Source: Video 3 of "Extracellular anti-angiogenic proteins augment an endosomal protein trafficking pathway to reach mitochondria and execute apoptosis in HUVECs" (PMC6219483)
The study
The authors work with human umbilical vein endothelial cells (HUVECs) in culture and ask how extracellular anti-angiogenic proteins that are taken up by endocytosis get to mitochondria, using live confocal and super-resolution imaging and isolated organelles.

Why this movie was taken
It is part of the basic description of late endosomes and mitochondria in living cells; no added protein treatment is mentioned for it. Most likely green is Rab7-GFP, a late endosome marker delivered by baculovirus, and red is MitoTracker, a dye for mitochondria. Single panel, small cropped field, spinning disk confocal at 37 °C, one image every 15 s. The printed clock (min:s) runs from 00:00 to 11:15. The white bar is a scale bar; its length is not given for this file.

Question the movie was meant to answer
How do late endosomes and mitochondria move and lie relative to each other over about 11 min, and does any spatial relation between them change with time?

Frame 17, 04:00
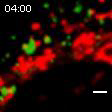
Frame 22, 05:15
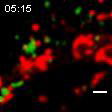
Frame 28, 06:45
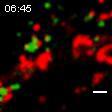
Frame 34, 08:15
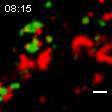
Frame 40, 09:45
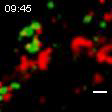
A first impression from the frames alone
A stable subdomain of the large Rab7 body carries mitochondrial-channel signal while mitochondria fade. Only slight double signal is visible at this edge early on. From about 03:30 a distinct lobe carries both signals, and it keeps the same place through lobing, probable budding and the focus shift, to 11:15. The resolved mitochondrial piece lies on the other side, so this lobe is a separate feature. MitoTracker signal across the field falls over the same period. Possible explanations are engulfed mitochondrial material, fused mitochondria-derived vesicles, dye trapped in an acidic lumen, lysosomal autofluorescence or a mitochondrion stacked in depth.

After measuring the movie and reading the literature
Red-labelled patch persists in a late endosome
One corner of a single large late endosome shows a small, separate peak of mitochondrial-dye signal in 39 of 46 movie frames, but this movie cannot tell swallowed mitochondrial material from stray dye or a tiny mitochondrion lying against it.

What decides the question is missing: there is no z-stack, no matrix-targeted protein and no unlabelled or single-label control. What follows concerns one Rab7 body in one field.

The large green body left of centre is a Rab7 compartment beside crowded mitochondria. On the side away from the resolved mitochondrial piece it carries a compact red spot. A strict test, a separate red peak inside the green mask, finds it in 39 of 46 frames, and in 29 of 33 from frame 14. Its red-to-green ratio in frames 22-46 is 0.77-1.25, against 0.20-0.31 in the rest of the body, so bleed-through cannot make it.

Several measurements weaken the first reader's account. The corner is already red at frame 2; around frame 14 it sharpens as the body contracts. It loses a quarter of its red at frame 22, when the whole field changes, and then varies about a flat mean. Mitochondria fade unevenly, and the inner piece dims partly because green moves over it. The spot keeps its place on the body to within a pixel, but frame-to-frame steps correlate only weakly with the body. Shifted red peaks land inside the body in 15% of 1908 trials, so a single overlap could be chance.

It is not common in this movie: 12 of 52 object-frames pass, and 8 of these are this body. In Video 1, 18 of 38 pass; one body there has a red pole in 7 of 9 sampled frames, while a purely green body has almost none. Video 2 cannot test it.

Its nature is inference. Mitochondrial material in or fused with the endosome (0.37) is hardly ahead of a small mitochondrion stacked or pressed against the corner (0.33), followed by off-target dye (0.2) and autofluorescence (0.07).

The source paper uses this video for brief contact and separation and does not mention the lobe in what I read. It does show merged Rab7 and MitoTracker bodies, in cells and in vitro, and reads them as contact or fusion. Mitochondria reaching Rab7 endosomes is published, a RAB7 role for mitochondria-derived vesicles is cited, and MitoTracker is known to be unspecific. All that is left as new is the time course of one red corner on one body: a real but ordinary example of a known kind.

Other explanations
A small mitochondrion or tip pressed against or stacked over the corner, about 0.33. For: single plane, crowded perinuclear field, chance overlap 15%, red structures of the same size nearby, weak co-movement, the paper describes contact. Against: peak inside the mask in 29 of 33 later frames; no pure-red part emerges. Needs a z-stack; cannot be run.
Off-target MitoTracker in an endosomal subcompartment, about 0.2. For: non-mitochondrial labelling is published. Against: one corner only. Needs a matrix-targeted protein; cannot be run.
Autofluorescence, about 0.07. For: need not fade with the dye. Against: drops with mitochondria at frame 22, though a focus change would do this too. Needs an unlabelled cell; cannot be run.
Bleed-through or colour compression, about 0.03. Against: R/G contrast within the body and the green-only body in Video 1.

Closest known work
Nearest: PMC6219483 (source; opened): same cells and markers, merged MitoTracker/Rab7 structures. Left as new: only the 11-minute follow-up of a red corner on 1 large Rab7 body, opposite a resolved mitochondrial piece.
PMC5290275 (opened): mitochondria enter Rab5 endosomes by ESCRT, which mature to Rab7 endosomes; mitochondria co-localise with Rab7. Differs: MEFs, FCCP stress and Parkin; I saw no single-lobe time course in the passages read.
PMC10916030 (opened): cites RAB7 as needed for fusion of mitochondria-derived vesicles with late endosomes; ovarian cancer cells.
PMC10917768 (opened): MitoTracker Red is not specific to mitochondria; horizontal transfer setting.
PMC7265236 (abstract only): Tollip and mitochondrial-derived vesicles.
PMC7532681 (abstract only): RAB7 and mitochondria-lysosome interaction, live imaging.
PMC8076251 (abstract only): endo-lysosome/mitochondria contact sites.

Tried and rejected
Bleed-through as sole cause: rejected. A lobe newly red at 03:30: rejected. Proof of movement with the endosome rather than mitochondria: failed, correlations weak. Selective resistance to fading: not established, right-edge mitochondria are nearly flat too and there is a jump at frame 22. Red corners as a common property of Rab7 bodies in this movie: withdrawn, only 12 of 52 object-frames pass the strict test. Chance overlap: 15% of shifts, so not excluded for a single view. Duplicate frames: none. Satellite body: leaves view after frame 34.

